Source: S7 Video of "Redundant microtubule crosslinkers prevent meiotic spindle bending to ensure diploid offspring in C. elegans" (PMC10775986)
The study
The authors film meiotic spindles inside living, anaesthetised C. elegans hermaphrodites (in utero), remove microtubule-associated proteins singly or in combination, and test how this affects spindle structure, chromosome separation and polar body formation.

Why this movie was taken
It shows a zyg-8(AID) worm treated with auxin, which triggers degradation of the tagged ZYG-8, a doublecortin-family protein that binds microtubules and also has a kinase domain. Green is GFP::Tubulin (spindle microtubules); red is mCherry::H2B (histone, marking chromosomes). It is a single panel, filmed from metaphase through anaphase, in one focal plane on a spinning disk confocal with a 100x objective. The methods give one image pair every 5 s, with focus adjusted by hand during filming, at about 21-24°C. No clock or scale bar is visible in the frames supplied; pixel size was 46 or 65 nm depending on the camera, and which applies here is not stated.

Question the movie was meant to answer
When ZYG-8 is degraded, what do the shape of the spindle and the movement of the chromosomes look like from metaphase through anaphase?

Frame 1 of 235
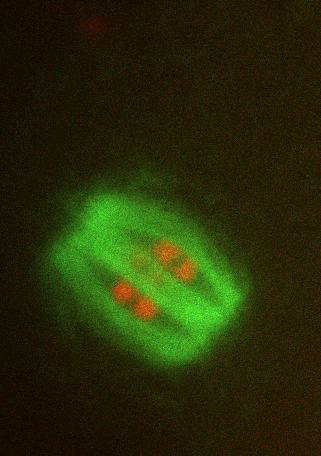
The subject is a female meiotic spindle in a C. elegans oocyte, built without centrosomes. Microtubules, reported by GFP::Tubulin, are organised into two poles by motors and crosslinkers, and they run alongside chromosomes marked by mCherry::H2B. In wild-type oocytes, the metaphase spindle shortens and rotates end-on to the cortex. Chromosomes then move toward the poles (anaphase A), and the spindle elongates as microtubules between the chromosome sets help push them apart (anaphase B), so that one set is discarded in a polar body. ZYG-8 binds microtubules, and here auxin has triggered its degradation. The test is whether the spindle keeps its shape and separates its chromosomes without it.

At this point the spindle is bipolar and at or near metaphase: the tubulin forms a broad barrel with wide, blunt poles. Two chromosome pairs lie in focus near the equator, each with its two lobes facing opposite poles, as expected of bioriented bivalents in meiosis I; paired sister chromatids in meiosis II could look similar. Fainter histone signal between them probably comes from chromosomes outside the focal plane. Tubulin-poor channels extend poleward from the lobes, while dense bundles run along their sides. ZYG-8 loss, if efficient, has therefore not prevented bipolarity or alignment here.

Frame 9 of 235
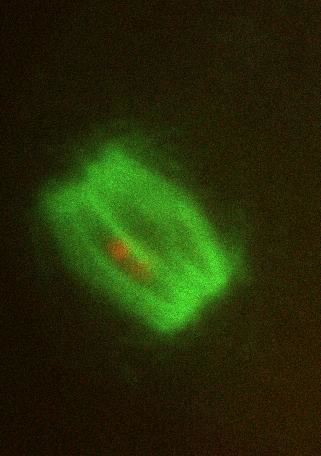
The spindle is still holding metaphase. Over about 40 s at the stated frame interval, no chromosome pair splits: wherever both lobes can be seen, they stay close together and aligned with the spindle axis, and the poles have not clearly drawn nearer to each other. Anaphase A has therefore not visibly begun, and neither has the shortening that precedes it in wild type.

As the focal plane drifts through the spindle, the faint middle histone signal sharpens into another two-lobed pair, confirming that it was an out-of-focus chromosome. Other pairs then fade, leaving one in view; the abrupt loss reflects focus, not movement. This section shows microtubule bundles flanking open channels, including one with no chromosome in focus, consistent with bundles running along the chromosomes' sides rather than ending on them.

The poles remain broad, and one now looks notched, as if its bundles converge in separate groups. This could reflect weak pole focusing after ZYG-8 loss, or just an off-centre section.

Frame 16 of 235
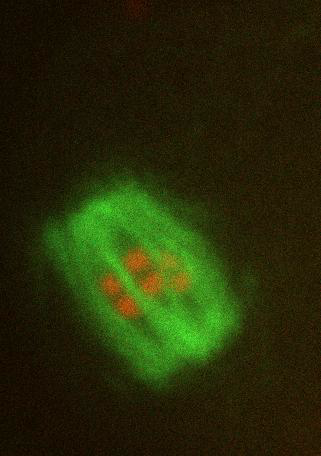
The spindle remains in metaphase, with its chromosomes still bioriented. As focus returns to the chromosomes, three two-lobed pairs appear side by side at the equator. Their number in view reflects the focal plane, but the lobe spacing of the sharp pairs does not measurably widen, so cohesion presumably still holds them together. The spindle also shows no clear shortening.

A tubulin bundle runs between neighbouring pairs, and tubulin-poor channels extend poleward from several lobes. This strengthens the view that chromosomes sit within lateral bundles, which still form with ZYG-8 targeted.

Both poles still look wide and uneven, with bundles ending in separate tips. Because this is now visible in a section containing chromosomes, an off-centre slice is a less likely explanation, and imperfect pole focusing is plausible; a wild-type comparison is needed.

Spindle and chromosomes shift together late in the interval, and a faint histone-positive body of unknown identity enters from the same direction, suggesting whole-sample movement rather than chromosome transport.

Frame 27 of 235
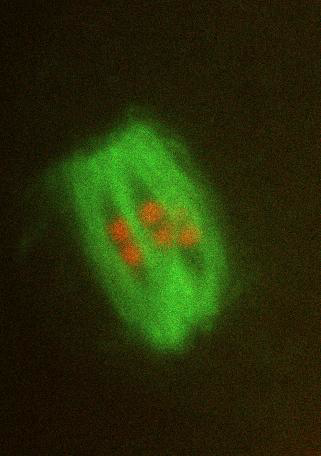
The spindle is still in metaphase, but it turns roughly 10-15° in the imaging plane as it moves through the field. The three chromosome pairs turn with it and stay aligned at the equator. Lobe spacing in the two clearest pairs is essentially unchanged, so homologs, if this is meiosis I, remain joined and the bundles hold the chromosomes as one unit. With no cortex in view, this could be cytoplasmic flow or worm movement; nothing identifies it as the programmed rotation, which in wild type accompanies spindle shortening.

Shortening is not visible here. The spindle looks somewhat longer, and one pole is narrower while the other stays broad and flat-ended. Without chromosome separation this is not anaphase B; a changed optical section or modest metaphase remodelling could explain it. The narrowing also makes pole width a less stable sign of ZYG-8 loss, although the blunt opposite pole still fits weak focusing.

Faint fibres beside the spindle are probably cytoplasmic microtubules.

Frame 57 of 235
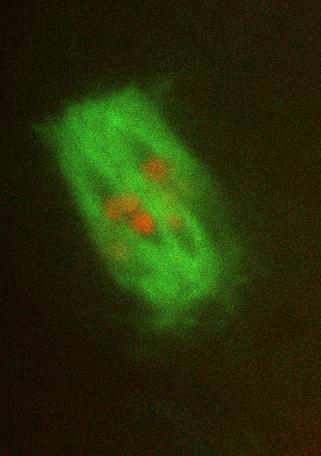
The spindle remains in metaphase, slowly lengthening while its chromosomes lose their tight row. Over about 150 s the pole-to-pole outline grows by roughly 7%, and it is about a fifth longer than at the start. Shortening, which precedes anaphase in wild type, is therefore not happening. Wherever both lobes of a pair are sharp, their spacing is unchanged, so cohesion presumably still holds.

Bivalents no longer sit side by side at the equator. Histone-marked lobes now lie in an oblique line, spread over about two lobe-spacings along the spindle axis compared with about 1.3 before. Different bivalents come into focus as the plane shifts, so the single lobes nearer each pole probably belong to staggered pairs at other depths rather than to separated partners. Loosened alignment fits other work, in which acute ZYG-8 loss lengthens metaphase spindles and misaligns chromosomes (PMC11398696), though changing depth could exaggerate it here.

Tubulin still forms a thick bipolar barrel around chromosome channels. One pole stays wide and flat, with fibres splaying from its corners, while the other becomes diffuse. Poor pole focusing after ZYG-8 depletion remains plausible.

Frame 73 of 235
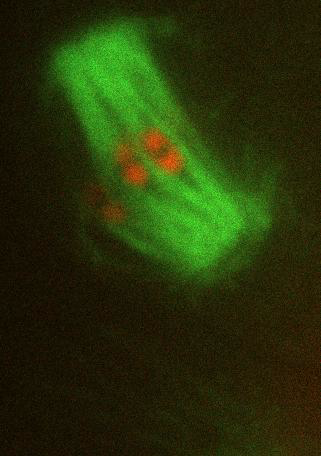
The spindle overelongates while still in metaphase. Over about 80 s its pole-to-pole length grows by roughly 14%, leaving it about 40% longer and narrower than at the start. Lengthening at this stage is opposite to the shortening that precedes anaphase in wild type. Other work finds that ZYG-8 loss gives overlong metaphase spindles and excess outward force, possibly through kinesin-5/BMK-1 (PMC11398696). That is a likely cause here, although no motor is labelled and tilt into the focal plane could add to the gain.

This is not anaphase B, because three histone-marked pairs resolve with closely spaced lobes, and the two clearest keep that spacing. Cohesion therefore presumably still holds the partners together.

Distinct bundles run past the central pairs. The third pair sits at the spindle margin, slightly nearer one pole, so the chromosome row is still oblique. Little tubulin lies on that pair's outer side; its bundles may be out of plane, or lateral organisation may be uneven here. Near that same pole, bundles converge on a broad, angular end, and fibres flare from a corner, changing in extent. Both poles look blunt, which fits incomplete focusing, while bipolarity persists.

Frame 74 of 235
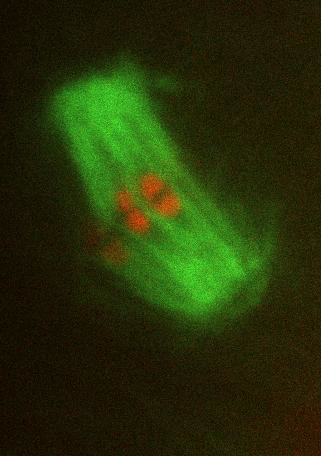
The spindle remains in metaphase, and over this single 5 s step it is displaced as a unit without visible remodelling. Both poles and all three chromosome pairs shift in the same direction by nearly the same amount, and spindle length and tilt barely change. Chromosomes pulled along their bundles would move relative to the poles, so cytoplasmic flow or movement of the worm is the more likely cause.

Lobe spacing in the two clearest pairs is unchanged, so cohesion presumably still holds the partners together. The slightly crisper gap between lobes in the best-focused pair probably reflects focus rather than the start of separation. The third pair keeps its place at the spindle margin, still with little tubulin on its outer side.

Both ends stay blunt, and the loose fibres at their corners travel with the spindle, suggesting they are linked to the poles. This remains compatible with incomplete pole focusing after ZYG-8 depletion, but adds no independent evidence.

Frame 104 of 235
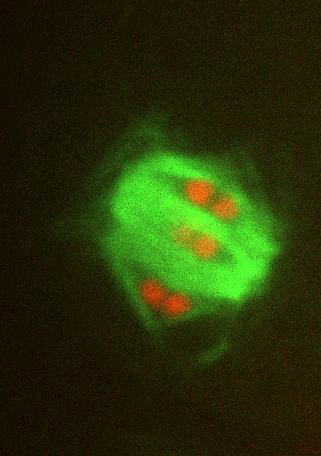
The overlong spindle buckles, its midspindle bundles splay apart, and it then collapses into a short, wide array, the first convincing shortening. Length peaks about 15 s into the interval, at nearly half as long again as at the start. Over the first minute the array folds near the equator, and individual tubulin bundles kink beside the chromosomes. Bundles come away from the array and bow into the cytoplasm on both sides, while one pole notches into two corners. Bent spindles and bundles splaying from the midspindle are known effects of ZYG-8 loss (PMC11398696); weaker bracing under outward force could produce both, though sample movement might help bend it.

The spindle then straightens as its poles draw together. By the end it is over one third shorter than at the start of the interval, its equator is about half as wide again, and tubulin is denser. In wild type, density also rises early in anaphase, with a net gain of shorter microtubules (PMC8225387), so compaction need not be the only cause.

The chromosome pairs remain joined or nearly so; a gap in one pair looks slightly wider, which is not enough to call anaphase A. The marginal pair now lies in an elbow between bundles from the two poles that meet outside it.

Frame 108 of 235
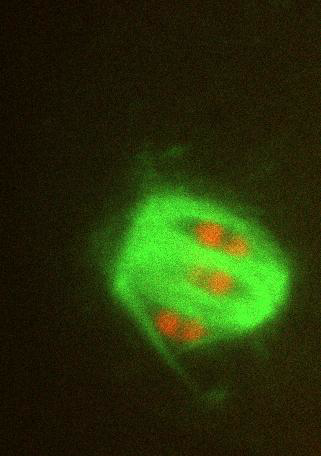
The spindle continues to compact before anaphase, now more in width than length. Over about 20 s it drifts and turns roughly 5-10° as a unit. The marginal chromosome pair draws closer to its central neighbours, narrowing the row of chromosomes by about a tenth, while pole-to-pole length barely changes. Crosslinked bundles pulling together, or the recovery from the bend, could bring the outer pair inward; a changing optical section could contribute.

Lobe spacing does not widen in any pair, so anaphase A has not begun and cohesion presumably still holds. Tubulin stays dense, and one pole now forms a nearly straight, wide face, again compatible with poor focusing after ZYG-8 depletion.

The bundle from a corner of that wide pole now extends past its meeting point with the bundle from the opposite pole, running beyond the marginal pair into the cytoplasm oblique to the spindle axis. The elbow around that pair is therefore loosely joined, which fits the splaying of midspindle bundles.

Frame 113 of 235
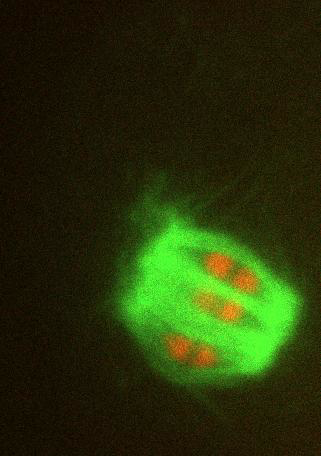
The spindle holds its compact, pre-anaphase form over about 25 s. Pole-to-pole length barely changes, so shortening has paused, and lobe spacing in all three chromosome pairs stays within measurement error. Cohesion presumably still holds.

The splayed bundle from the corner of the wide pole looks shorter, and a band of tubulin appears along the outer side of the marginal pair. A faint fibre still projects beyond it, and the change comes within about 5 s while the section shifts, so depth is a likelier cause than capture of the bundle by its neighbours. In either case, some microtubules remain outside the main array, as expected if midspindle bundling is weak.

The opposite pole changes from rounded to a flat face with two corners, while fibres still flare from a corner of the first. Both poles now end bluntly, compatible with weak focusing after ZYG-8 depletion.

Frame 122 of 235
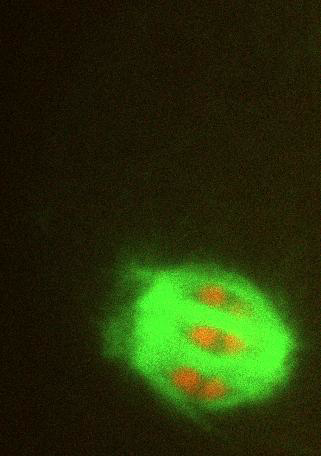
The spindle holds its compact, pre-anaphase form for about another 45 s. Pole-to-pole length barely changes, and lobe spacing does not widen in any chromosome pair, so cohesion presumably still holds. One lobe of an outer pair fades unevenly while its partner stays visible, more likely because that end leaves the focal plane than because it separates.

The splayed bundle beside the marginal pair projects clearly into the cytoplasm again within about 10-15 s before fading. Microtubules therefore remain splayed outside the array, and their visibility follows the optical section.

The spindle turns a further 5-10° as a unit. The pole that had become flat rounds off, so its two corners were transient or section-dependent. The opposite pole stays wide, with tubulin fibres fraying across its face, so it remains the more consistent sign of incomplete focusing after ZYG-8 depletion.

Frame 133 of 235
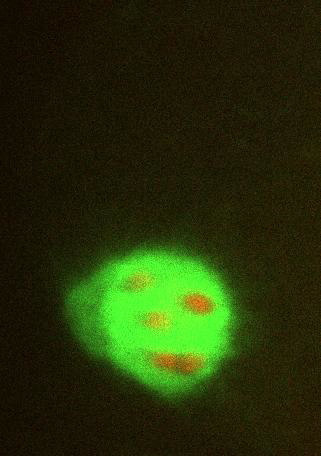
The spindle becomes rounder over about 55 s, probably because it tips partly out of the focal plane as well as, or instead of, shortening. The dense tubulin body loses about a fifth of its pole-to-pole length while its width hardly changes, but the lobes of the marginal chromosome pair also look closer together by a similar fraction. Tilt predicts both changes; renewed pre-anaphase compaction alone would explain only the shortening.

Late in the interval, the other two pairs each lose the lobe facing the narrower pole, and a single histone-marked lobe comes into focus nearer that pole, between their rows. It is probably part of a bivalent at another depth, since it appears within about 10 s without a traceable path from either pair. Anaphase A is therefore not established, and the marginal pair remains joined.

Outside the wide pole, the frayed fibres give way to a smoother, fainter tubulin cap. This may be out-of-focus pole microtubules, so the change does not show that pole focusing has improved.

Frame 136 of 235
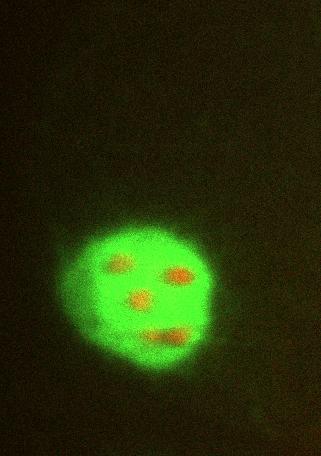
The spindle holds its compact form without visible chromosome separation. Over about 15 s it drifts and turns roughly 5-10° in the plane, and the chromosomes turn with it, so they are still carried as part of one microtubule array. The single lobe near the narrower pole keeps almost the same distance from the two lobes nearer the wide pole. An anaphase A movement should widen that gap, so this supports the view that these are parts of bivalents at different depths.

In the marginal pair, the lobe facing the wide pole fades while its partner stays clear and the two remain in contact. Focus or tilt explains this better than loss of cohesion.

The tubulin body shortens perhaps another tenth, but with the section still changing, this could be continued tipping as easily as compaction. The narrower pole now has a straighter face, and the wide pole's faint cap looks rounder; neither change is clear evidence of altered pole focusing.

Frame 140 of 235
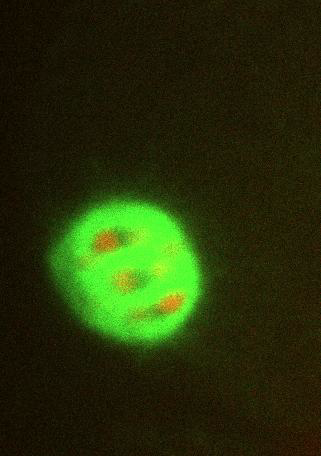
The chromosome partners may now be starting to separate, making this the best candidate so far for early anaphase A. In the marginal pair, the lobes touched 20 s ago; their spacing then grows by about a third, most of it in the first 15 s, while overall spindle length hardly changes. Faint partners also emerge beside the two lobes nearer the wide pole, so three pairs now show similar gaps. These partners are distinct from the fading single lobe near the narrower pole, supporting its assignment to another bivalent.

The gaps are poor in both tubulin and histone. In wild-type oocytes, ring-shaped protein complexes sit between homologs and can remain there as the homologs part, so similar material might exclude microtubules here, but it is unlabelled.

The focal plane is still changing and the marginal pair turns about 20°, more than the spindle as a whole, so reduced tilt could explain much of the widening. Continued separation is needed to confirm cohesion loss.

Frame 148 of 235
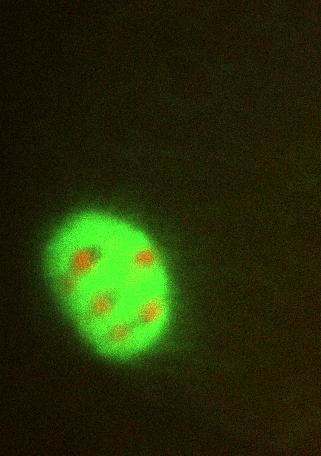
Early anaphase A now looks more likely. Over about 40 s the tubulin body becomes about a fifth shorter along its pole-to-pole axis, leaving it clearly wider than it is long, yet the marginal pair's lobes do not come closer. Their spacing grows by a little under a tenth within 15 s and then holds for about 25 s, with a tubulin-poor gap between them. Increased tilt would shrink both distances, so loss of cohesion is a better explanation. The poles are therefore closing on chromosomes that have parted but move apart only slowly or intermittently.

Histone-marked lobes lie in two rows, close to opposite faces of the spindle. A bright lobe at the narrower face came into focus within about 10 s, so its position, not its appearance, is the evidence.

In wild type, chromosomes also begin separating inside a shortened spindle, so ZYG-8 depletion has not visibly blocked this step. The spindle turns about 15° with its chromosomes, but without the cortex in view this cannot be called programmed rotation. The wide pole's faint cap disappears, consistent with out-of-focus microtubules.

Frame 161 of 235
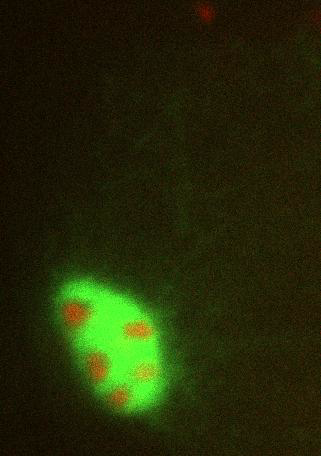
The spindle now looks like an anaphase A spindle, with chromosomes close to its poles and the densest tubulin between the two sets. Over about 65 s, the tubulin body loses roughly a fifth of its pole-to-pole length, mostly from microtubules poleward of the chromosomes: lobes at the wide pole, once well inside it, now lie almost at its edge. In wild type, tubulin also shifts from the poles to the space between the chromosomes; tomography attributes this mainly to changed nucleation and turnover and argues against inward sliding (PMC8225387).

The two rows do not move farther apart, so there is no anaphase B yet; their spacing is unchanged or slightly smaller. Part of the narrowing comes abruptly, within about 10 s, as some lobes sharpen and others fade, so a changed section contributes.

The tubulin-poor gap inside the marginal pair has filled with tubulin, possibly central-spindle microtubules gathering between separated partners. ZYG-8 depletion has therefore not visibly prevented this arrangement; whether the array can elongate is the remaining test.

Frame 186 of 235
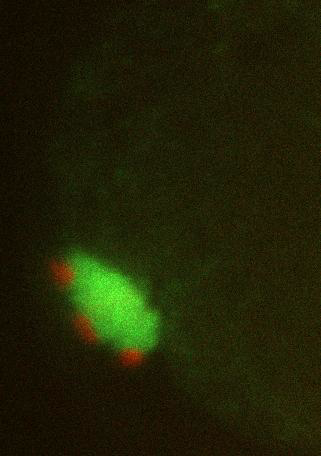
Anaphase stalls with the chromosome sets already separated: over about 125 s the two rows stay almost the same distance apart while both are visible. Anaphase B should widen that gap, so the outward push is not yet evident. In the study's control movie the sets start moving apart within about a minute of reaching this arrangement, if its frame interval matches, so the pause looks long here.

Meanwhile the tubulin mass dims and narrows gradually along the pole axis, by about an eighth over the first 105 s. Pole microtubules are probably still being lost, as they are in wild-type anaphase, while those between the sets persist. In the last 20 s the inner row vanishes, the tubulin body narrows abruptly, and the outer row appears to project beyond it. That timing points to a focus change, so the outer set's exposure is at least partly a matter of section. An extra inner lobe between the rows could be lagging or simply at another depth.

The outer set faces away from a diagonal edge of faint cytoplasmic tubulin, probably the cortex, suggesting an end-on position suited to polar body extrusion. Fibres splay from the opposite, cytoplasmic face, then fade.

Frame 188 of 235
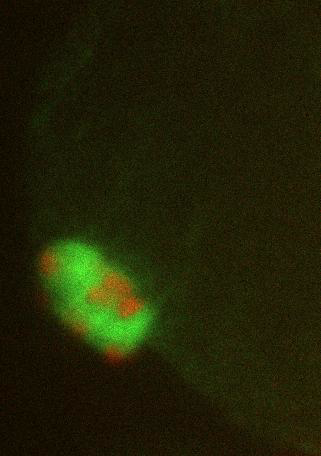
The spindle still holds both chromosome sets, with dense microtubules between them: about 10 s later, inner histone-marked lobes return at the cytoplasm-facing side while the outer lobes remain faintly visible. Chromosomes could not regroup so fast, and the tubulin briefly shows only a small, dim profile before returning at near full size, so these changes reflect depth. Some outer lobes again overlap the tubulin edge.

With both sets in one section, they remain separated by less than the spindle's width and by no more than in early anaphase, so anaphase B elongation is still not evident. One inner lobe sits nearer the middle, possibly lagging or tilted in depth. The cytoplasmic edge meets the spindle's flank, and the outer set faces away from the cytoplasm, strengthening the case for a cortical, end-on position. Separation has paused for over three minutes, which fits slow anaphase after ZYG-8 loss, but one spindle cannot establish the cause.

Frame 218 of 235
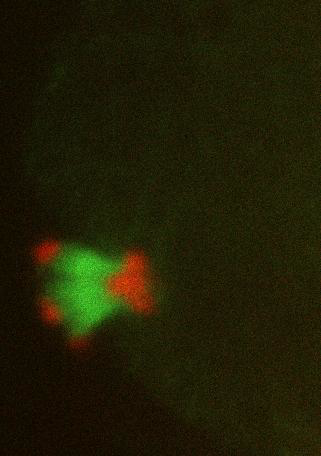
The spindle is now in anaphase B: the two chromosome sets move apart while dense microtubules fill the space between them. Over about 150 s their separation grows by roughly 65-95%, depending on which early section is taken as the start, and about two-thirds of the gain comes in the first 100 s. A steady gain while both sets remain visible is hard to attribute to focus alone, although changing tilt may add to it. The outward push was therefore delayed rather than blocked, and once under way its pace is close to that in the study's control movie, if frame intervals and scale match.

The inner lobes gather into one compact mass, including the possible laggard. The outer lobes stay spread, so the tubulin becomes a wedge tapering toward the inner set. The control keeps both sets as flat plates through the early push, whereas the study's ZYG-8 knockdown and zyg-8(or484) movies show a similar taper, so it may come from ZYG-8 loss. Uneven microtubule loss or bundling could cause it, as could an unlabelled contractile ring.

The cytoplasmic edges now meet the spindle's flanks, leaving the outer set projecting beyond them. This fits early polar body budding, but completed extrusion is not shown.

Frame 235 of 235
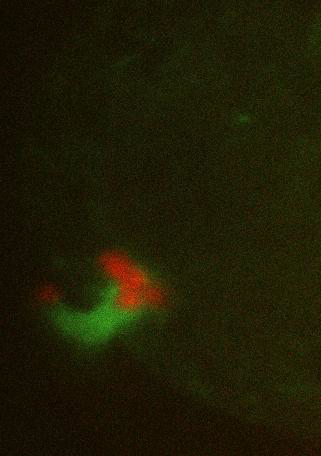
Anaphase B reaches its limit: chromosome separation grows by about another tenth in the first 20-30 s, then stays level for about 30 s. The final gap is about 2.7 times the metaphase lobe spacing, compared with nearly 4 times in the study's control movie, although this recording may end before elongation does.

The tubulin wedge narrows close to the inner set, with a notch deepening on one flank and a concavity on the other, where the cytoplasmic edges meet the spindle. Indentation at that level fits an unlabelled contractile ring closing around the midspindle, but local microtubule disassembly could look similar. Tubulin declines by about a quarter over the first minute, as expected when late-anaphase microtubules are lost, though focus may contribute.

In the last two frames the array appears as a thin, curved band. The wedge becomes this band in one 5 s step, with tubulin halving and one outer lobe vanishing together, so it is a different optical section rather than sudden thinning or bending of the whole array.

Some outer chromosomes still project beyond the cytoplasm, but the movie ends without visible polar body closure. With ZYG-8 targeted, this spindle overelongated, buckled, shortened and separated its chromosomes late.

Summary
The oocyte builds this spindle without centrosomes. Microtubule bundles run alongside the chromosomes; in wild type, the spindle shortens, then elongates to push one chromosome set into a polar body. Times assume 5 s per frame from frame 1.

With ZYG-8 targeted for degradation, the spindle stayed bipolar, but its metaphase form was unstable. It lengthened steadily by nearly half until about 6.3 min, while its chromosome row became oblique. It then buckled near the equator, with bundles kinking and splaying from the midspindle, and by 8.6 min it had straightened, widened and shortened by over a third. Visible chromosome pairs stayed joined for about 11 min; partners probably began separating around 11.6-12.3 min. By 13.3 min, much of the pole tubulin had gone and dense tubulin lay between the two sets. Their spacing then barely grew until about 15.6 min. From there to 18 min it increased by roughly 65-95% as anaphase B pushed the sets apart, and it levelled off near 18.5 min. The array narrowed beside the inner set; the curved band in the last two frames is a different optical section. Polar body closure was not seen.

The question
The spindle is bipolar, with broad, often frayed poles and flanking bundles (frames 1, 16); it overelongates (57-77), buckles and splays (78-92), then compacts (94-122). Chromosomes separate in a short spindle (140-161), pause, then move apart (188-224). ZYG-8 is therefore not strictly required for bipolarity or separation, if degradation was efficient. Overlong, bent spindles with splayed midspindles and misaligned chromosomes match independent ZYG-8 depletion (PMC11398696). Compared with the study's control movie, the pause before anaphase B is long (over 3 min compared with about 1 min or less) and the final gap smaller (about 2.7 compared with nearly 4 lobe spacings), while the pace of the push is similar. Each rests on one spindle and assumes equal frame intervals and comparable stages. A drifting focal plane blurs anaphase onset and lagging chromosomes; programmed rotation and completed extrusion are unresolved.

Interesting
1. The metaphase spindle lengthened by nearly half while lobe spacing hardly changed, then buckled (frames 27-87). Excess outward force on weakly braced bundles could cause both; other work links ZYG-8 loss to outward force from kinesin-5/BMK-1 (PMC11398696). Confidence is high for lengthening and bending, low for cause here. Test with ZYG-8 degradation in a bmk-1 mutant, with z-stacks and tubulin photobleaching.

2. The sets paused for over 3 min, then separated at near-control pace but stopped early (frames 148-230). A brake that is released late, such as excess crosslinking, could do this: ZYG-8 is reported to exclude SPD-1/PRC1 from the anaphase spindle (PMC11398696, citing other work). Confidence is moderate for the pause, low for early arrest because of tilt and a possibly truncated movie. Test by imaging SPD-1 and co-depleting it.

3. Inner chromosomes gathered into a compact mass while outer ones stayed spread, making a wedge (frames 208-224). The study's ZYG-8 knockdown and zyg-8(or484) movies show a similar shape, but its control keeps flat plates through the early push. A contractile ring pressing on a weakly bundled array, or local microtubule loss, could cause it. Confidence is moderate for the shape, low for cause. Test by imaging myosin and membrane with tubulin, and by inhibiting contractility.

